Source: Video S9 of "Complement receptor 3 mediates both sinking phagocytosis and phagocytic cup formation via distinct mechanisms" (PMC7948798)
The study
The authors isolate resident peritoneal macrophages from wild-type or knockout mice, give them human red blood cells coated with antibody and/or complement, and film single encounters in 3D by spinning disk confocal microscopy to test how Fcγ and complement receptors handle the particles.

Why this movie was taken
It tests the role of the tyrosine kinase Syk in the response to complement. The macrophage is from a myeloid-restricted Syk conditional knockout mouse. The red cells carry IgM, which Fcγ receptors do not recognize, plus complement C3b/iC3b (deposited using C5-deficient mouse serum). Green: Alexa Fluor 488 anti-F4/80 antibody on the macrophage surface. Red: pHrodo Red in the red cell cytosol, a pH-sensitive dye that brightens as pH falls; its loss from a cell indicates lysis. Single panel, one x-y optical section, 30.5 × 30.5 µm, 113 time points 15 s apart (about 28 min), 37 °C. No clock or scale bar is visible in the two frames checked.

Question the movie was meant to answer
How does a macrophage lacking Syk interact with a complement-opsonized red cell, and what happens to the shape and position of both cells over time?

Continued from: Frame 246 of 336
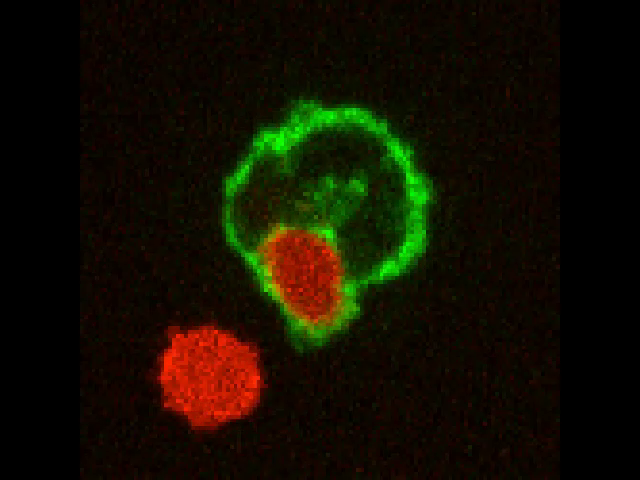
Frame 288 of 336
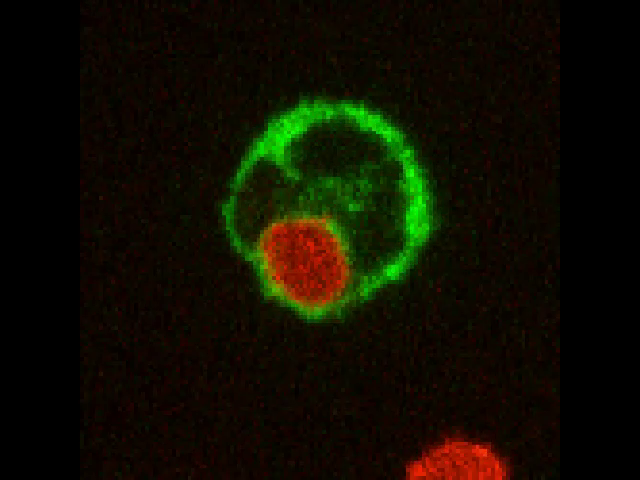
Without Syk, the macrophage now brings its wrapped prey into the body of the cell, so the inward movement that lagged behind wrapping catches up. Over about 3½ min the prey's outer tip moves inward about 1 µm and its inner end about 0.5 µm, so the prey both shortens and shifts inward. The notch between body and sleeve fills out, mostly late, and the macrophage becomes nearly round. Cortical tension, probably from actomyosin, could flatten the bulge as the squeezing edge relaxes and lets the prey round up, though tilting of the pair could contribute.

The F4/80-labelled cap first narrows to a point, then shrinks to a thin rim, as expected of surplus ruffled membrane being retracted once the edges have met. A spiky free red cell passes within about 1-1.5 µm of that point without being caught.

Enclosure in this plane persists, supporting uptake without Syk. Sealing in depth is unproven, and pHrodo signal shows neither lysis nor clear acidification.

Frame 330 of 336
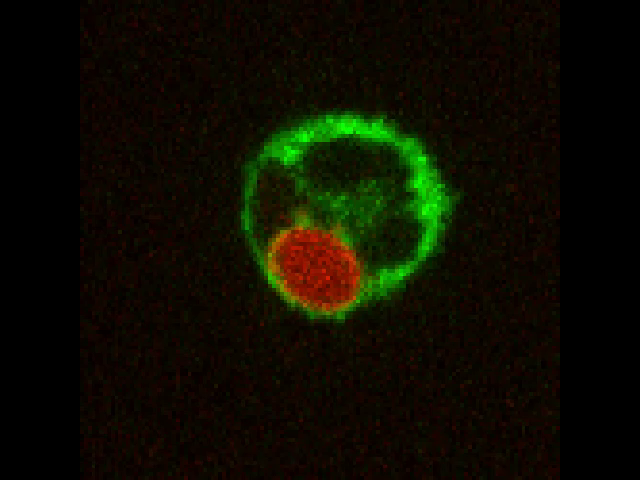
Without Syk, the macrophage holds its wrapped prey and finishes smoothing its surface over it, so uptake looks stable rather than reversing. Over about 3½ min, mostly in the last minute, the small shoulder beside the prey disappears and the outer F4/80 rim becomes one continuous curve. Cortical tension, probably actomyosin-driven, would flatten the bulge as surplus sleeve membrane is withdrawn. Meanwhile the prey turns and becomes a broader, smoother oval at the cell's edge; relaxed squeezing or tilting would explain this, and it travels no clear distance inward.

Small ruffles rise on the macrophage's far margin midway and then subside, so protrusion continues after wrapping. Late, a small F4/80 tuft appears at the prey's inner end, perhaps a phagosome membrane fold or nearby vesicles.

From first contact, enclosure in this plane took about 16 min and has lasted about 9 more. Syk therefore seems dispensable for complement-driven engulfment here, though not necessarily for its speed. The prey's pHrodo signal shows no lysis or clear acidification, and sealing in depth remains unproven.

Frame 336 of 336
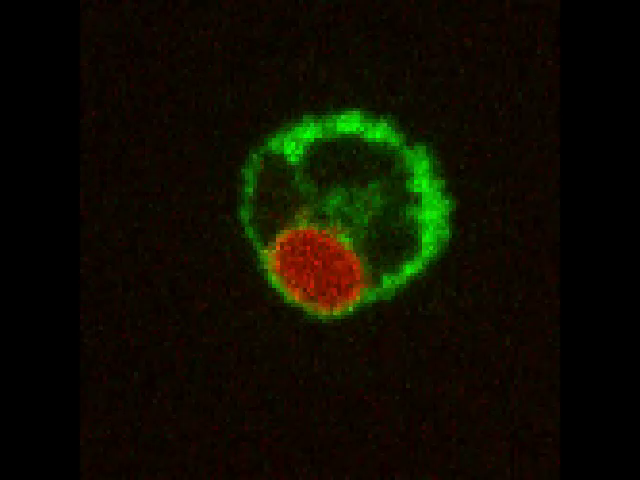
Without Syk, the macrophage ends the movie still holding its wrapped prey at its edge, with little change over the last 30 s. The prey moves no more than about 0.2 µm and keeps its smooth oval shape, and the F4/80 rim over its outer face stays closed in this plane. The macrophage's cortex is still active: the pointed ruffle on its far margin blunts into a broader bulge, and shallow dents appear beside it and next to the prey.

The F4/80 tuft at the prey's inner end persists and more label lines part of that inner face, as expected if surface membrane carrying F4/80 now forms the phagosome wall.

The pHrodo signal shows no lysis or clear acidification. The dye sits in the cytosol of an intact red cell, so it may not report the phagosome space early on; slow maturation, a gap out of plane or bleaching are also possible. In Syk-knockout HL60 cells, phagosomes acidify poorly after complement-mediated uptake (PMC7744523). Complement therefore supported capture, squeezing and wrapping here, probably through CR3 signalling that bypasses Syk. This one cell cannot show whether Syk loss changes the speed of uptake, nor confirm that its Syk gene was deleted.

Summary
Macrophages recognise iC3b on a target mainly through the integrin CR3, which must couple to actin to take the target in. Here a macrophage from a Syk-knockout mouse did this over about 16 min. For the first 2 min red cells drifted past, and one nearly touched and left without being held. At about 2 min a second red cell made contact and stayed. The F4/80-labelled contact became a shallow dent by about 5.5 min, and the prey then sank steadily, with about half its outline covered by 10.5 min. By 14 min it was pinched into an hourglass at the level of the macrophage's outline, and over the next minute more of it passed inside. A thin sleeve of membrane then covered the part left outside and met over the tip at about 18 min, while the prey still bulged outward. Over the next 6 min the bulge flattened, probably through cortical tension, and the prey settled inside the rounded outline, where it remained at 28 min. The persistent pHrodo signal shows it never lysed.

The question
The movie answers partly. A macrophage from a Syk-knockout mouse captured, squeezed and enclosed a complement-coated red cell (contact, frame 24; dent and sinking, 66-126; waist, 168-192; sleeve, 192-216; enclosure in this plane, 219; stable to 336). The prey went from spiky to smooth, was pinched, and became an oval at the macrophage's edge. The macrophage became concave, grew a thin sleeve, then rounded up; it drifted only slightly. Syk therefore appears unnecessary for these steps. Companion movies support this: IgG-coated red cells stay outside Syk-knockout macrophages (Video S7), while complement-coated ones are pulled in as hourglasses (Video S8). The authors call this mode sinking phagocytosis, and a commentary on the study says Syk loss abolished cups and sped up sinking (PMC8191298). A wild-type macrophage in Video S3 instead raises membrane folds and covers its prey within about 3 min of the movie's start, but single cells cannot settle speed. One optical section cannot prove sealing, nor can this cell prove Syk loss.

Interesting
Sinking came first and wrapping finished the job. The waist stayed at the macrophage's outline while prey moved in past it (frames 168-180); the sleeve then spread over a nearly stationary tip (192-219). This suggests squeezing through a ring followed by membrane advance, so protrusion may not need Syk even if tall cups do. I am fairly confident of the order, less of the force. Imaging F-actin and myosin II in 3D, with Arp2/3 or myosin inhibitors, would test it.

The captured red cell lost its spicules as the contact broadened (frames 57-66), while free cells stayed spiky. Adhesion may tense its membrane. Confidence is moderate, because the prey was tilting at the time. Full z-stacks and a red cell membrane dye, with CR3-blocked contacts as control, would test it.

The enclosed prey's pHrodo signal did not brighten over about 10 min, though a small pHrodo-positive spot appeared inside the macrophage just ahead of the prey from about frame 207. The phagosome may be unsealed or slow to acidify, as in Syk-knockout HL60 cells (PMC7744523), or the intact red cell's membrane and haemoglobin may buffer its cytosol. Confidence is low, since bleaching, seen in free cells too, could mask a rise. An impermeant outside probe for sealing, pHrodo on the prey surface, bleaching controls and wild-type cells would separate these.

